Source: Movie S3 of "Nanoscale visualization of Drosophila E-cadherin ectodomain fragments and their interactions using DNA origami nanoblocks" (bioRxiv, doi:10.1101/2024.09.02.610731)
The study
The authors attach purified Drosophila E-cadherin ectodomains (made in S2 cells, biotinylated through a SNAP-tag at the membrane-proximal end) to streptavidin sites along one side of a block of folded DNA about 120 nm long, and image them by electron microscopy and high-speed atomic force microscopy (HS-AFM).

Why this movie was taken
It is one of three HS-AFM movies of whole ectodomains (DEectW-Sbio) on blocks with five biotin sites about 21.5 nm apart. It films one ectodomain anchored on a block and another that is not anchored to it. There are no cells and no fluorescent markers: a fine tip scans molecules on APTES-coated mica in buffer with 4 mM calcium, at 25°C. The orange scale is presumably height, brighter being taller (no colour bar is given). Single panel, 60 × 60 nm, 0.3 s per frame, clock printed from 0 to 7.5 s. No structures are labelled in the frames.

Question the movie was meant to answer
How do the anchored and unanchored molecules behave over time, in shape and in position relative to each other?

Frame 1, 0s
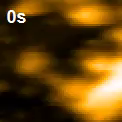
Two Drosophila E-cadherin ectodomains probably lie here end to end as a loose pair, one held on the DNA block and one free of it. The authors describe this movie as flexible motion of a dimer-like structure formed by an anchored and an unanchored molecule. Each ectodomain has a slender membrane-distal strand of cadherin repeats, which carries adhesion, and a bulky membrane-proximal globule; in earlier AFM work the globule stood about 7 nm high and the strand about 3 nm (PMC8325961). Here a biotin–streptavidin link near the globule replaces the membrane, and the block stands in for the cell surface.

The block is the tall ridge at one side of the field. The lower of two projections from its flank fits the anchored molecule's globule. A low strand runs from it to a rounded lobe, about 26 nm between centres. Judged from the height scale, the lobe reaches roughly 0.7 of the projection's height and the strand under 0.4. The distal parts of anchored molecules in the companion movies also reach only about 0.4. The lobe is therefore probably the free partner's globule, or overlapping parts of both molecules, with bound distal strands between. One bent ectodomain remains possible. A taller body across low ground has no link to the pair and is probably a bystander.

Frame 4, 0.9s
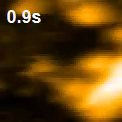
The pair begins to flex: its outer lobe moves while the low strand keeps it joined to the anchored molecule's probable base. The lobe keeps its place at 0.3 s, spreads into a ragged, wider shape by 0.6 s, and by 0.9 s is smaller and about 6 nm closer to the block. The strand stays well above the mica level in every frame, so the image gives no sign of the two parts separating.

Probably the slender distal strands bend at flexible joints while the lobe loosens its hold on the mica, driven by thermal motion. The linker between the second and third cadherin repeats of this protein lacks calcium-binding residues and is a predicted bending site (PMC8325961), but the bend cannot be placed on a particular repeat here. Ragged edges along the scan lines suggest that the lobe moved during a single pass, so its apparent shrinkage need not be refolding, and the tip may have nudged it. A second low limb now reaches from the lobe toward the groove between the two projections, perhaps a mobile part of either chain.

The isolated body stays put across low ground and takes no visible part.

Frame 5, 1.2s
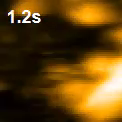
The pair folds in quickly toward the block: its outer lobe now lies roughly 9 nm from its 0.9 s place, a larger step than the earlier one. Rigid repeats cannot simply shorten, so the likeliest explanations are that the joined chains bend at flexible joints, that the two molecules slide or pivot where they touch, or that part of the structure lifts off the mica where the tip records it poorly. The lobe has broken into offset streaks, so its domains are probably moving between successive scan lines, faster than a frame can capture; the tip may contribute by pushing them.

The thin strand no longer stands out, but broken, low material still spans the space between the lobe and both projections from the block. The partner therefore stays beside the anchored molecule through the jump, although contact in a blurred frame does not prove a bond. Which projection serves as the anchored base is less certain than before.

The isolated body remains essentially still, with low ground between it and the moving pair.

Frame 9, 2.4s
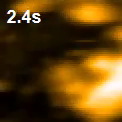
The pair settles into a compact posture against the block. By 1.5 s the streaks of 1.2 s give way to a smooth lobe about 9 nm from the centre of the lower projection, and it keeps nearly the same place and outline through 2.4 s. The structure therefore changed from extended to folded within a few tenths of a second, then held the new posture for about 0.9 s.

The lobe merges with the lower projection with almost no dip between them, and low material also reaches the upper one. If the lobe is the free partner, its bulk now sits close to the anchored molecule's base, with the distal strands probably bent between. Contacts between globules are also conceivable: earlier AFM found several cases of two E-cadherin ectodomains tied together by their globules and left that interaction to be tested (PMC8325961). Re-adhesion to the mica, contact with the block, or one ectodomain folded on itself would look similar, because domains are not resolved.

Brief streaks at 2.4 s lie on the side facing the isolated body. They may be a mobile segment passing under the tip, but they form no bridge to that body, which stays put.

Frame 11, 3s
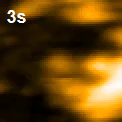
The pair leaves its compact posture, so that state was a pause lasting a bit over a second and not a permanent fold. The lobe keeps its place and outline at 2.7 s; by 3 s it is centred about 6 nm away, swung sideways along the block and slightly outward. A low shelf still joins it to the lower projection, and low material spans the space to the upper one. The parts therefore stay in contact as the lobe swings, as expected if flexible distal strands hold two bulkier ends together.

A sharp break along one scan line separates the lobe from the shelf below it. The structure probably jumped while the tip was crossing it, so the two pieces may include the same domains caught in two positions. Weak adhesion to the mica or block giving way, by thermal motion or a push from the tip, would explain a pause followed by a jump.

The streaks facing the isolated body were gone by 2.7 s. The lobe has moved somewhat toward that body, but roughly 17 nm of low ground still separates them, and the body does not respond.

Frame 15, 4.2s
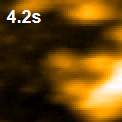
The pair holds its swung posture for 1.2 s, a second pause after the jump. The lobe jitters only 2–3 nm: it is smooth at 3.3 s, cut by scan-line breaks at 3.6 and 3.9 s, and smooth again by 4.2 s. Probably it has found a new weak hold on the mica or block while still making small, fast movements.

The lobe and the lower projection coexist in complete frames, joined by low material. They therefore look like separate parts of an arch, which weakens the suggestion at 3 s that the two pieces were the same domains caught twice. This fits two bulky ends joined by slender distal strands. The lobe also stays linked to the upper projection throughout, a little more firmly by 4.2 s. The projections lie about 16 nm apart, not far from the 21.5 nm site spacing, so the upper one may be another anchored molecule that the lobe touches. Which anchored molecule belongs to the pair, and whether three molecules meet here, cannot be settled.

The isolated body stays put across roughly 15 nm of low ground.

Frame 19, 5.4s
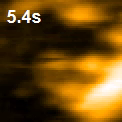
The pair's second pause gives way to renewed fluctuation without the two parts coming apart. The lobe stays whole until 4.5 s, then breaks along scan lines at 4.8 s and remains split through 5.4 s. The whole field begins to shift at 5.4 s, by about 1 nm at the block and 3 nm farther out because the frame caught the shift midway; once this is discounted, the lobe has barely travelled. Its domains are probably rocking or briefly lifting around a loose contact, perhaps helped by the tip.

A low strand bows outward from the lobe to the lower projection, around a hollow clearest at 4.8 and 5.1 s that partly fills by 5.4 s. Such a bow is what flexible distal strands would make while still joining two bulkier ends, and it fits the authors' description of flexible membrane-distal portions in partners that stay bound. The lobe also stays linked to the upper projection. One ectodomain bent back to the block could produce this loop too; unresolved domains leave both readings open.

The isolated body moves only with the shared shift.

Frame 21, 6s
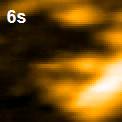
The pair's lobe re-forms and then partly disappears again, so it alternates between a steady hold and rapid movement within about 0.3 s, while the low strand keeps the two parts joined. The split lobe of 5.4 s is whole and rounded by 5.7 s, near its earlier place relative to the block, showing that the posture is recoverable. By 6 s only a thin strip with a sharp edge remains, on the side facing the loop. The field shift that began at 5.4 s is complete by 5.7 s and does not explain the loss. The missing side probably reflects domains that moved or lifted while the tip crossed them, not lost protein.

The hollow is clearer again at 5.7 s and persists at 6 s, so its partial filling at 5.4 s was transient. The low outer strand and both projections outlast the lobe's changes. In the two-molecule reading, the partner's bulky end rocks while the bound distal strands hold; a single bent ectodomain could look the same.

The isolated body follows only the shared shift, with low ground around it.

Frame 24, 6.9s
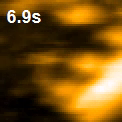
The pair starts to loosen outward: its lobe reappears by 6.3 s about 5 nm from the strip seen at 6 s, farther from the block, and stays near there through 6.9 s. Its return supports the view that the strip was missing a moving portion and not lost protein. The lobe is now lower and ragged, with sharp edges along scan lines, so its domains are still jumping during a pass, probably because their hold on the mica or block is loose.

The hollow deepens by 6.3 s and remains, and the link from lobe to upper projection becomes lower and fainter while the outer strand still runs to the lower projection. The partner therefore seems to be giving up its contact with the upper projection while keeping its connection to the lower one. This modestly favours the lower projection as the anchored member of the pair, but it does not settle whether the loop is one ectodomain or two.

The isolated body stays put across about 15 nm of low ground; faint streaks there at 6.9 s may be a mobile segment or scan noise, but they form no bridge.

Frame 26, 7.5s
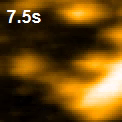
The pair swings back out into an extended posture without separating, so its bent, looped state was reversible. At 7.2 s the lobe is a thin strip cut along scan lines, with low material smeared through the hollow, probably chains moving during the pass. By 7.5 s the lobe is whole and rounded, roughly 10 nm away and farther from the block, joined by a low strand to the lower projection much as at 0 s. The lobe probably lost a weak hold and re-adhered as the flexible distal strands straightened, with thermal motion or the tip supplying the push.

The loop has opened: low ground now separates the lobe from the upper projection, which stays put. This strengthens the lower projection as the anchored member and suggests that the upper one is a separate molecule or part of the block, touched only transiently. The strand is still well above the mica level, so the pair ends as it began, in contact. That fits the authors' account of flexible partners that remain bound, although a continuous outline alone cannot show a specific bond or exclude a single ectodomain.

The isolated body stays in place and was never bridged to the pair.

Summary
The moving structure is probably a loose pair of Drosophila E-cadherin ectodomains, one tethered to the DNA block and one free, joined by slender, flexible distal strands. The authors describe it as a dimer-like structure whose membrane-distal portions flex while the partners stay bound. The pair began extended, with a low strand between the block's lower projection and an outer lobe about 26 nm away (0–0.6 s). It folded in to about 12 nm by 1.2 s and paused at about 9 nm from 1.5 to 2.7 s. It then swung sideways by 3 s and held a second posture at about 14 nm, looped against a second projection, until 6 s; within it the lobe broke up and re-formed from 4.8 s. It loosened to about 18 nm at 6.3–6.9 s and was extended again, at about 25 nm, by 7.5 s. Throughout, low material joined the lobe to the lower projection. Weak contacts with mica or block, made and lost by thermal motion and perhaps helped by the tip, would explain the pauses and jumps. A taller body elsewhere moved only with shared drift and is probably a bystander.

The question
The movie answers this partly. In the two-molecule reading, the free partner's position relative to the anchored one changes within tenths of a second, from extended at 0 s to folded at 1.5 s, looped at 4.2 and 5.7 s, and extended at 7.5 s. The connection never visibly breaks in the 26 frames, so the partners appear to move while staying in contact. The lobe is about 0.7–0.8 as high as the anchored base, whereas distal parts of anchored molecules in the companion movies are about 0.4; this favours a second globule or overlapping molecules. Identities remain inferred. If the lobe is one molecule's own folded distal end, or if the isolated body is the free partner, the movie would show no binding, and my reading would change.

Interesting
1. The lobe returns at 7.5 s to within about 1–2 nm of its 0 s position relative to the block. The pair may have a preferred extended shape, or the mica a sticky spot. Confidence is high for the return and low for the cause. Many repeat recordings on differently treated mica, and with less calcium, would separate these.

2. The structure pauses for a second or more, then jumps within a frame or two, yet stays joined. This could reflect a few metastable bends, or adhesion and release of its outer end. Confidence is moderate, from one example. Dwell times at several tip forces and scan rates would show whether the tip drives it, and domain-specific tags would locate the joints.

3. Flexible distal strands may let a bond survive large swings of the bulky ends, which could help junctions tolerate movement. Confidence is low, because contact may not be a specific bond and the mica holds both molecules. Blocks with a single site, binding-deficient ectodomains, and calcium removal would test whether the loop needs two molecules and whether the contact is adhesive.

